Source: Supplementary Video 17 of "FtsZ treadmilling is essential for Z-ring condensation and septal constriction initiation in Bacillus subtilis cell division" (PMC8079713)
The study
The authors film division proteins in live B. subtilis, a rod-shaped bacterium. FtsZ is a cytoskeletal protein whose short filaments move by treadmilling (growing at one end, shrinking at the other) and assemble into a Z-ring at mid-cell. They add FtsZ inhibitors to cells at different division stages and ask what role treadmilling has.

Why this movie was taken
The main inhibitor was PC190723, and the assay was repeated with other agents to check whether effects were specific to it. Here MciZ, a B. subtilis peptide that acts on FtsZ, is added from outside. Grey signal is fluorescently labelled FtsZ, most likely FtsZ-GFP from its native locus (strain SH130); cells lie flat, probably in a microfluidic chamber with flowing medium. Single panel. The printed clock reads -00:10 to 01:03, taken as hours:minutes, about 1 min per frame; "+MciZ" marks treatment. Scale bar 5 µm. Strain and growth conditions are inferred from the text.

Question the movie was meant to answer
What happens to FtsZ and to Z-rings at different division stages after MciZ is added, and how soon?

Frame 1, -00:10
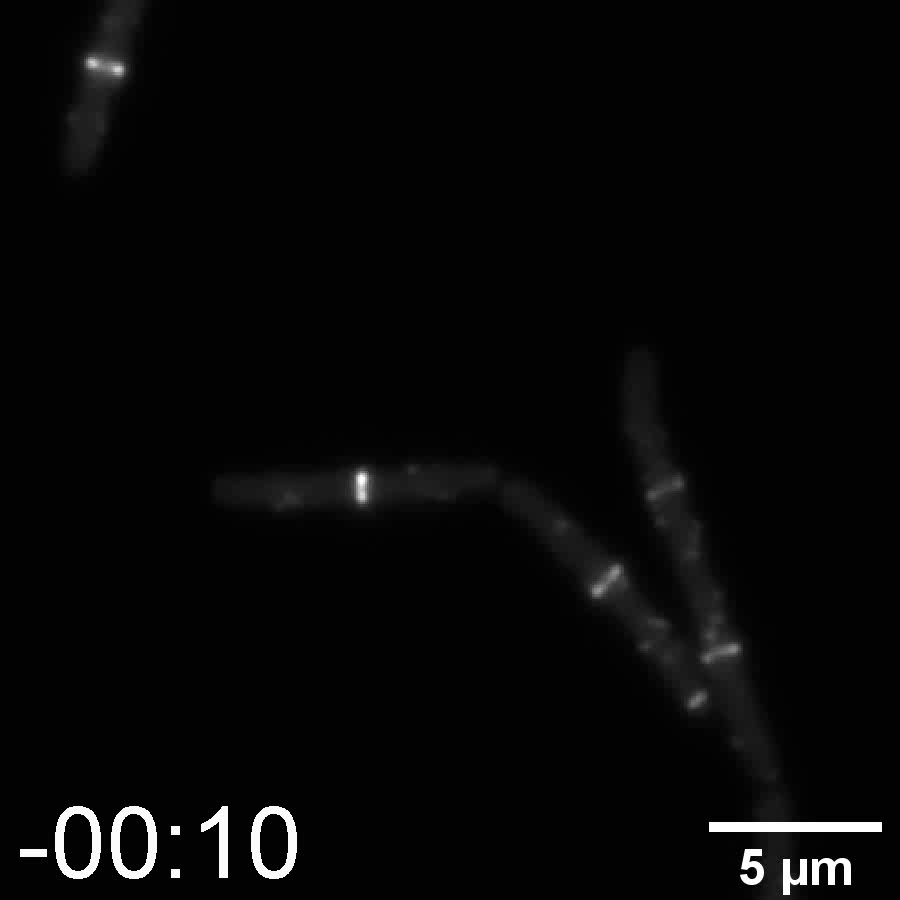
These are rod-shaped *B. subtilis* cells, some joined end to end in chains, caught in different stages of division before MciZ arrives. FtsZ, a GTP-binding tubulin relative, cycles between a cytoplasmic pool and short membrane-attached filaments. In other work these filaments treadmill around the cell circumference, condense into a mid-cell Z-ring and recruit the enzymes that build the septum. Filaments constantly turn over, so a young ring lasts only while subunits keep being added.

Six FtsZ bands cross the cells here. Four span the full cell width, so those rings have assembled but constricted little: one in the uppermost cell, where paired edge spots show a hoop seen side-on, one in the middle chain, and two in the right chain, the upper of which is much fainter and probably still assembling. The horizontal cell's ring is the brightest and covers only about four fifths of the cell width, so it is probably already constricting. The sixth, near the lower end of the middle chain, is distinctly shorter and probably marks a late septum. Faint FtsZ patches between rings are likely filaments not yet gathered into a ring, and the dim haze is the unassembled pool.

MciZ is known to bind FtsZ and is proposed to cap the filament minus end, impairing assembly (PMC5045927). The test is whether rings at these different stages disperse, and how fast; a single frame cannot show treadmilling itself.

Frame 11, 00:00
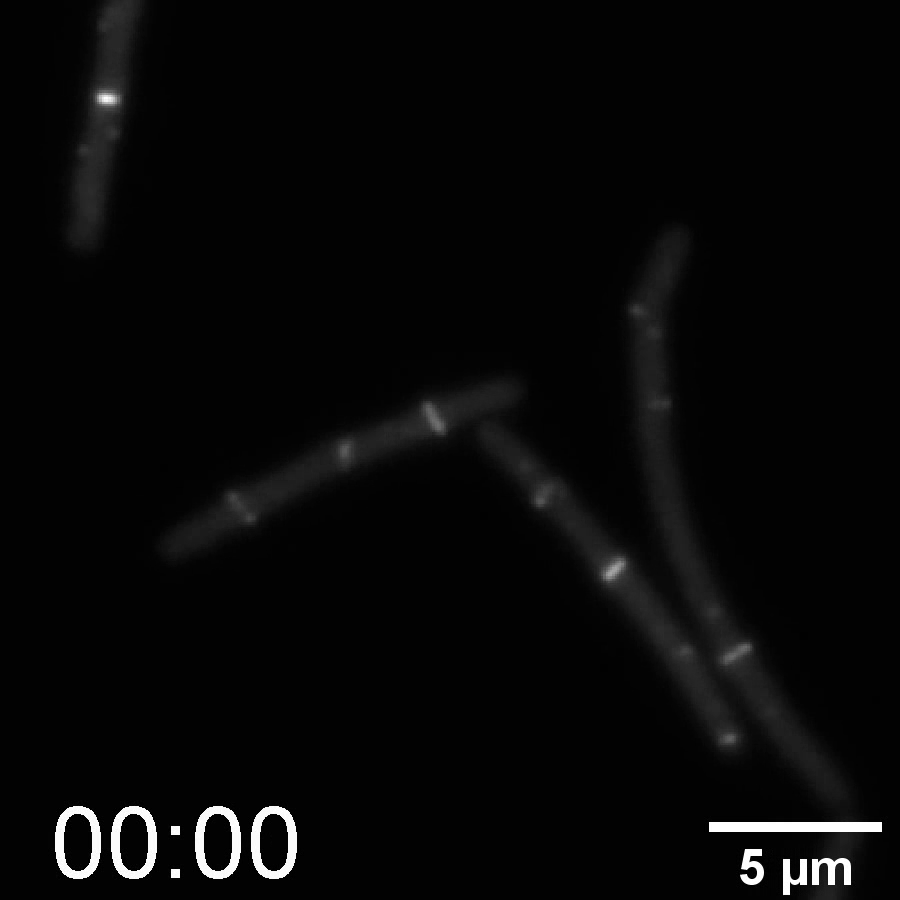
Before MciZ has any labelled effect, the cells are dividing normally: FtsZ is leaving closing septa and building rings at the future mid-cells of the daughters. In the horizontal cell, which lengthens from about 8 to 11 µm, the bright ring narrows from about 0.8 to 0.4 µm and ends as a dim central remnant, while scattered FtsZ condenses into a cross-band on either side of it. The same subunit pool probably feeds both, as filaments shed from the old ring rejoin elsewhere. The uppermost cell's paired spots draw together into one compact patch about half the cell width, as expected of a constricting ring, and the middle chain's main ring shortens by about a third. The right chain's faint upper band loosens into shifting patches, so it was probably a nascent ring.

In the last two minutes loose FtsZ briefly leaves the membrane signal: the share of fluorescence held in rings and patches falls by about half, most clearly in the right chain, while cell outlines stay as sharp as before. MciZ is an unlikely cause, because sister movies with other FtsZ inhibitors show a similar dip around 00:00, just before their labels appear. The medium switch may briefly disturb filament assembly, or shift focus in depth; the frames cannot separate these.

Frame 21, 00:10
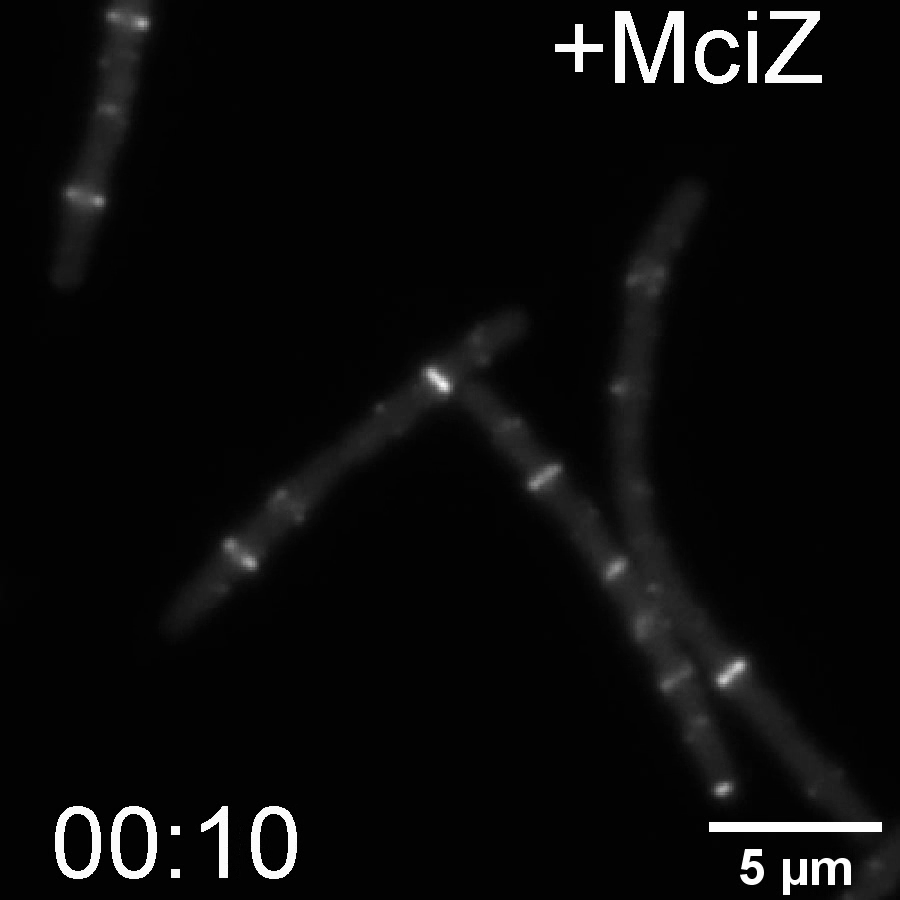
Ten minutes into labelled MciZ exposure, the cells still assemble Z-rings, so FtsZ polymerisation is not yet visibly blocked. In the uppermost cell, the constricted central ring fades to a faint remnant while two new rings, seen as paired edge spots, form on either side. The middle chain does the same: its short central ring dims as loose FtsZ above it tightens into a sharp full-width band and a weaker band gathers below. The horizontal cell loses its central remnant, while its two flanking rings strengthen and the cell lengthens to about 13 µm. The right chain's lower ring also brightens.

FtsZ released from finishing septa is probably being reused in these rings. MciZ may not yet have reached an effective concentration inside the cells, through slow delivery or uptake, though partial inhibition cannot be excluded.

FtsZ patches were back by 00:02, so the dip at 00:00 was brief and was not the start of a lasting loss of filaments.

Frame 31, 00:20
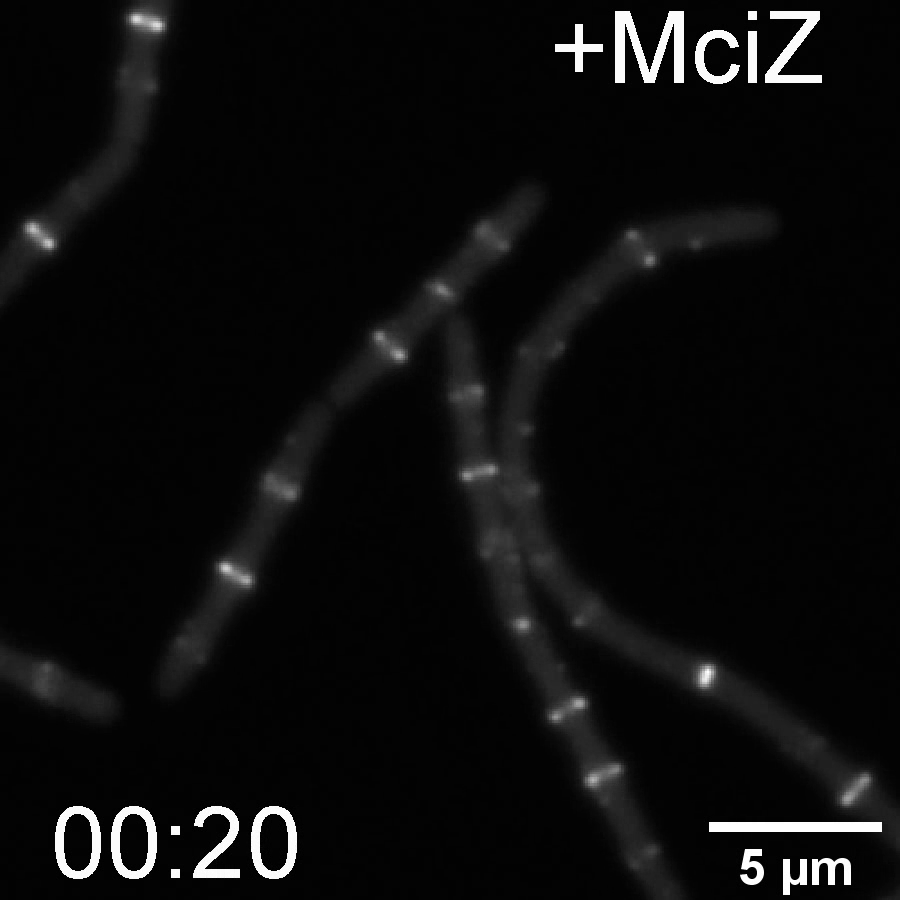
Twenty minutes after the MciZ label appears, the cells still complete the whole FtsZ cycle: rings constrict, empty out, and new ones form in the daughters. In the originally horizontal cell, the bright ring nearer the free upper end shortens to an intense bar, then fades over the last few minutes to a small remnant, while a new ring sharpens on each side. Its older central septum now shows a narrow waist without FtsZ, as expected once the new poles are being shaped. The middle chain's central remnant shrinks to a dot as its flanking bands become sharp rings. The right chain's bright ring narrows, and another forms below it.

New assembly needs polymerising FtsZ, so inhibition remains weak or absent, probably because little peptide has reached the cytoplasm. Growth is also undisturbed, with cells about a third longer. The right chain's upper stretch holds mostly loose patches and weak, shifting bands; they could be early inhibition or simply immature rings.

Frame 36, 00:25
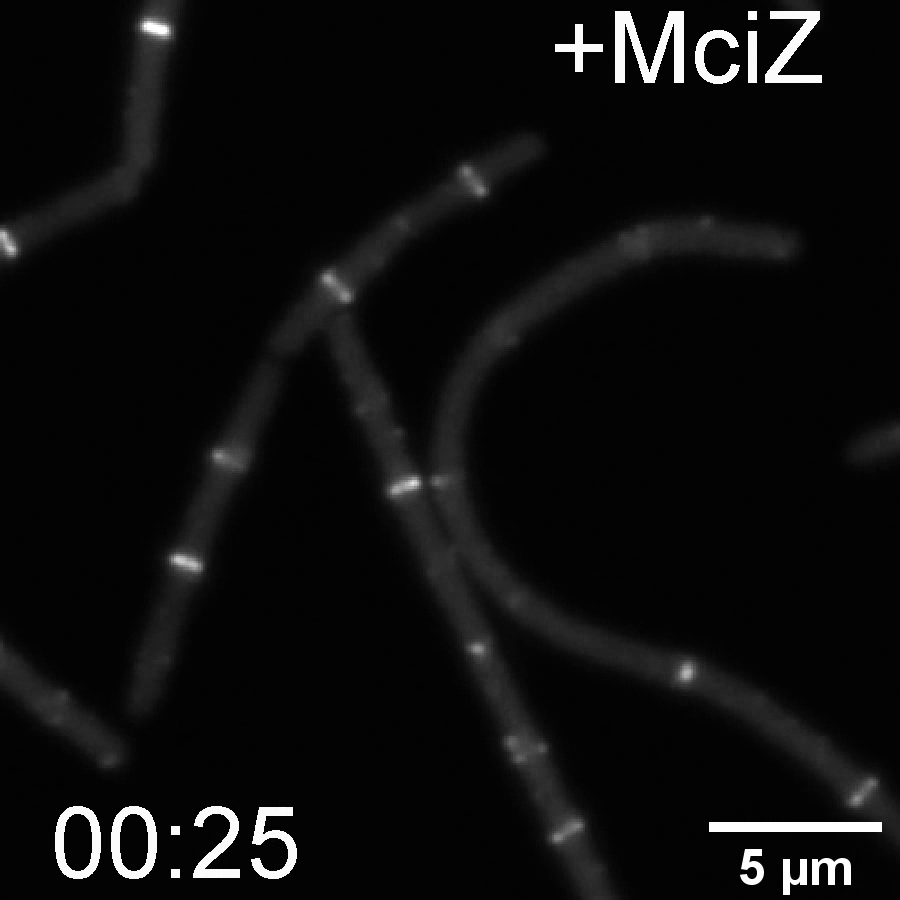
MciZ now appears to be acting: FtsZ is leaving loose patches and young bands, while several dense rings persist and keep constricting. In the middle chain, the weak band nearest its upper end breaks into scattered spots by 00:25, the diffuse patch below the bright ring disappears, and a ring farther down splits into loose clusters. The right chain's paired spots near its free end blur into haze, and the faint bands between rings thin out in the uppermost and lower-left cells. Meanwhile the uppermost cell's ring and the brightest rings of the middle and originally horizontal chains shorten and intensify, so blur or bleaching alone cannot explain the loss.

Minus-end capping by MciZ probably leaves filaments too short-lived to condense, whereas dense rings may retain filaments better. Competition for subunits could contribute, and one flanking ring near the originally horizontal chain's free end still sharpens, so inhibition looks incomplete. The right chain's unstable bands at 00:20 may have been an early sign.

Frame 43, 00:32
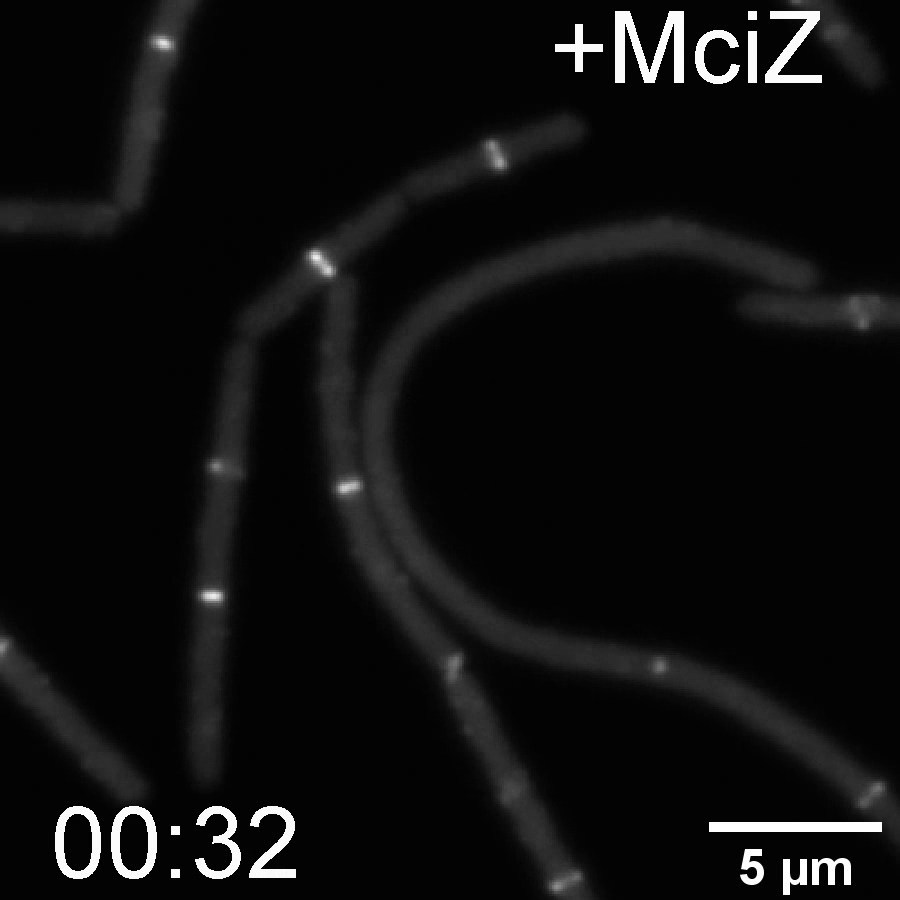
MciZ is now separating rings by stage: FtsZ can no longer hold loose assemblies together, while committed rings continue constricting. In the right chain's upper stretch, scattered patches give way to smooth haze, as expected when membrane filaments return to the soluble pool. The middle chain's weak upper band briefly regathers, as late as 00:31, then disperses by 00:32. FtsZ therefore still polymerises, but probably cannot accumulate enough lasting filaments to condense. Its lower clusters also fade, and the originally horizontal chain's weak ring stays patchy and dims.

Dense rings behave differently. In the uppermost cell, the middle chain and the originally horizontal chain they shorten into compact bars or spots, so inward septum growth probably continues. The right chain's small, late ring dwindles, which could be normal completion rather than MciZ. Some full-width rings persist, so protection is not limited to visibly constricted rings.

Spacing between neighbouring rings grows by roughly 15%, showing that elongation continues while fewer new division sites mature.

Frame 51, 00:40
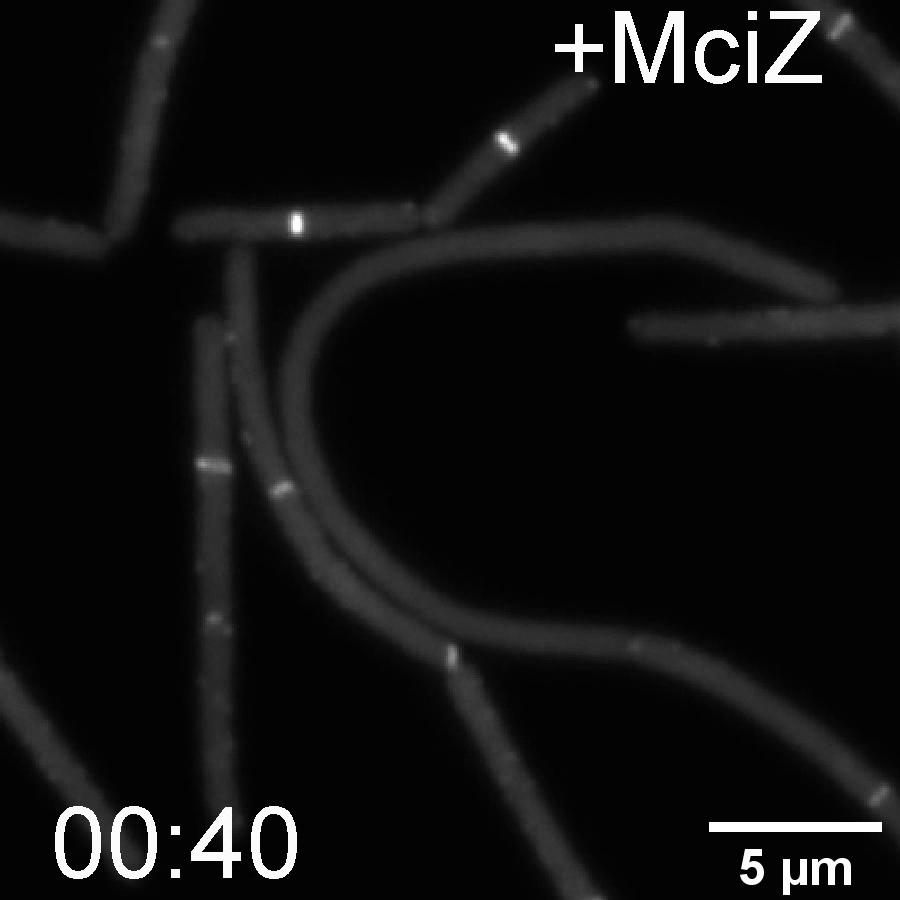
MciZ is now clearing FtsZ from unfinished sites, while established rings keep closing and no new ring visibly matures. In the cell nearest the right edge, a split, patchy ring weakens and then disperses at about 00:37, leaving small specks, as expected when filaments cannot be replenished. Weak bands in the middle chain also vanish. The right chain's small late ring dwindles to a dot. Beyond it, the long curved stretch stays ringless for about 32 µm, up from about 27 µm at 00:32, with no obvious waist along it, which suggests filamentation.

In the upper chain, paired ring-edge spots merge into bright, compact bars, so FtsZ still concentrates during apparent constriction. The detached lower cell's bright ring instead empties to a remnant by 00:40, having first shrunk to about half the cell width, so it is probably completing its septum; MciZ-driven loss is possible without a membrane or wall label. The same cell's weaker ring, brighter on one edge at first, fills in across the cell, perhaps using released subunits. A faint ring is therefore not necessarily doomed and inhibition remains incomplete.

That lower cell separates from its neighbour by 00:33, and its upper part then lengthens by about 15%. Wall splitting at finished septa and elongation therefore continue.

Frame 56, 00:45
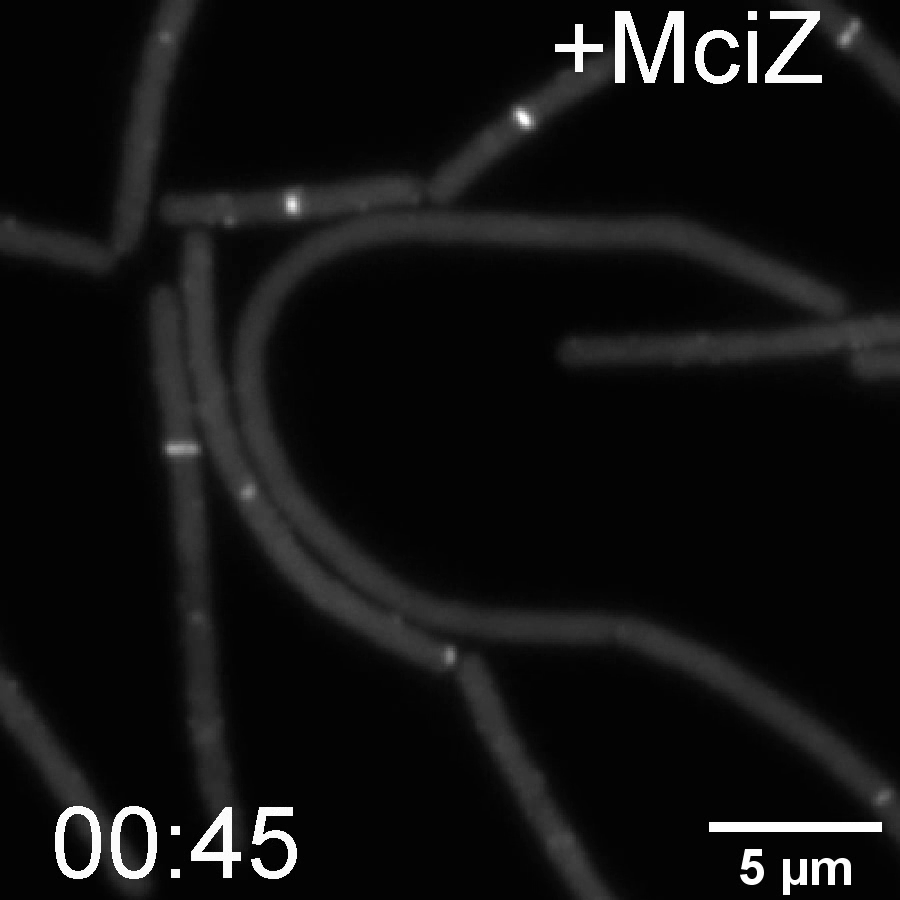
Committed rings are finishing under MciZ, and one weak ring has even filled in, although most loose FtsZ has gone. In the shorter curved cell, lying between the leftmost cell and the long curved one, the mid-cell ring had already narrowed to about half the cell width by 00:36. It now empties within about four minutes, passing through a vague patch to leave a small spot. A ring that shrinks first and empties afterwards is probably closing its septum rather than dispersing, though without a membrane label neither is proved. The ring near the far end of the long curved chain also shrinks and dims.

In the two upper cells, FtsZ bars shorten into compact spots, and the horizontal cell's spot dims from about 00:43, as expected late in septation. FtsZ at the septum below the shorter curved cell dwindles to a spot on one pole as a gap opens to the next cell, so a committed division finishes despite MciZ.

The leftmost detached cell's ring now spans the whole width and has brightened since 00:40, so its FtsZ can still gather even though MciZ has cleared weak bands elsewhere. Unequal peptide uptake, or an already anchored ring, could explain this. The horizontal cell lengthens by about 8%, and no new site appears.

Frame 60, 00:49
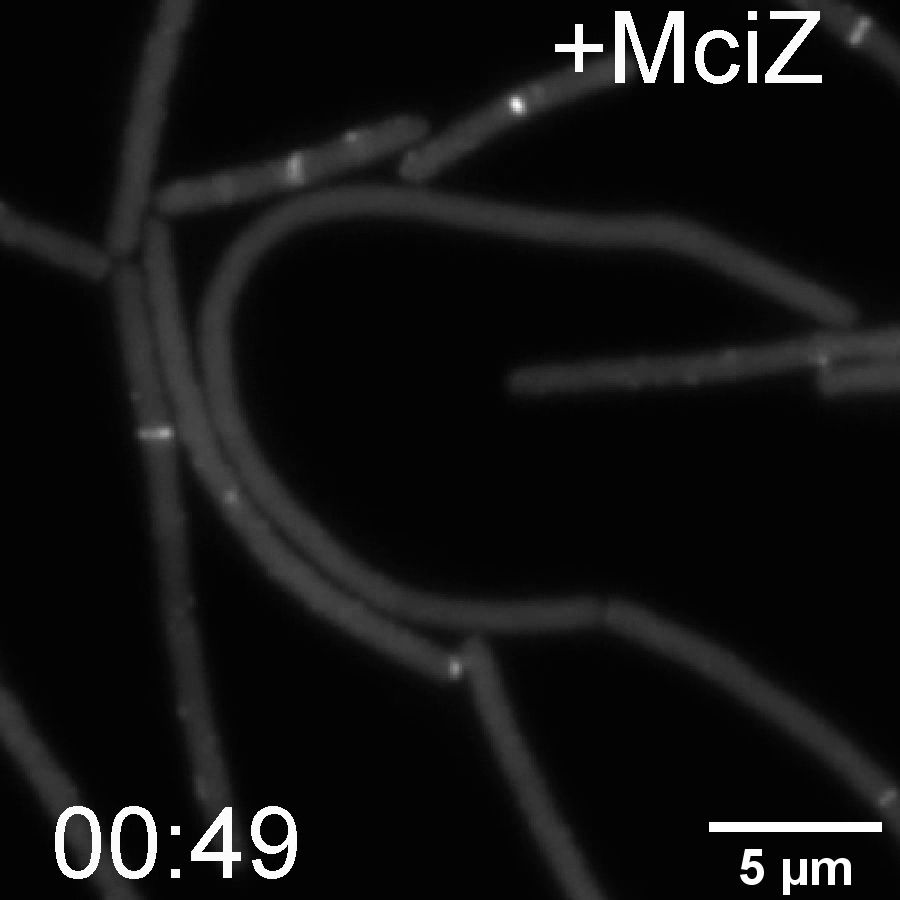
FtsZ is being released from a late septum in the horizontal cell, but the daughter halves are not building new rings from it. The bright central spot loses roughly 40% of its signal from 00:45, and in the 00:49 frame the remaining FtsZ lies as a dimmer streak across the septal plane. It may be dispersing over the nearly closed septum, though cell rolling could add to the elongated look. Small clusters appear in one daughter half and shift between its sides without joining into a band. Filaments therefore still form, but MciZ capping probably keeps them from lasting long enough to condense.

The neighbouring upper cell's compact spot stays bright, and the leftmost cell's full-width ring holds, slightly dimmer.

The right chain's old ring has now finished its work: a narrow dark gap without FtsZ lies where that ring narrowed from full width at about 00:10 to a dot by 00:40. Most of this closure happened after the MciZ label appeared, and the last of it after loose FtsZ had dispersed, so a committed septum probably reached completion under the peptide. The long cell beyond the gap is about 37 µm and still ringless, consistent with filamentation, although hidden septa cannot be excluded.

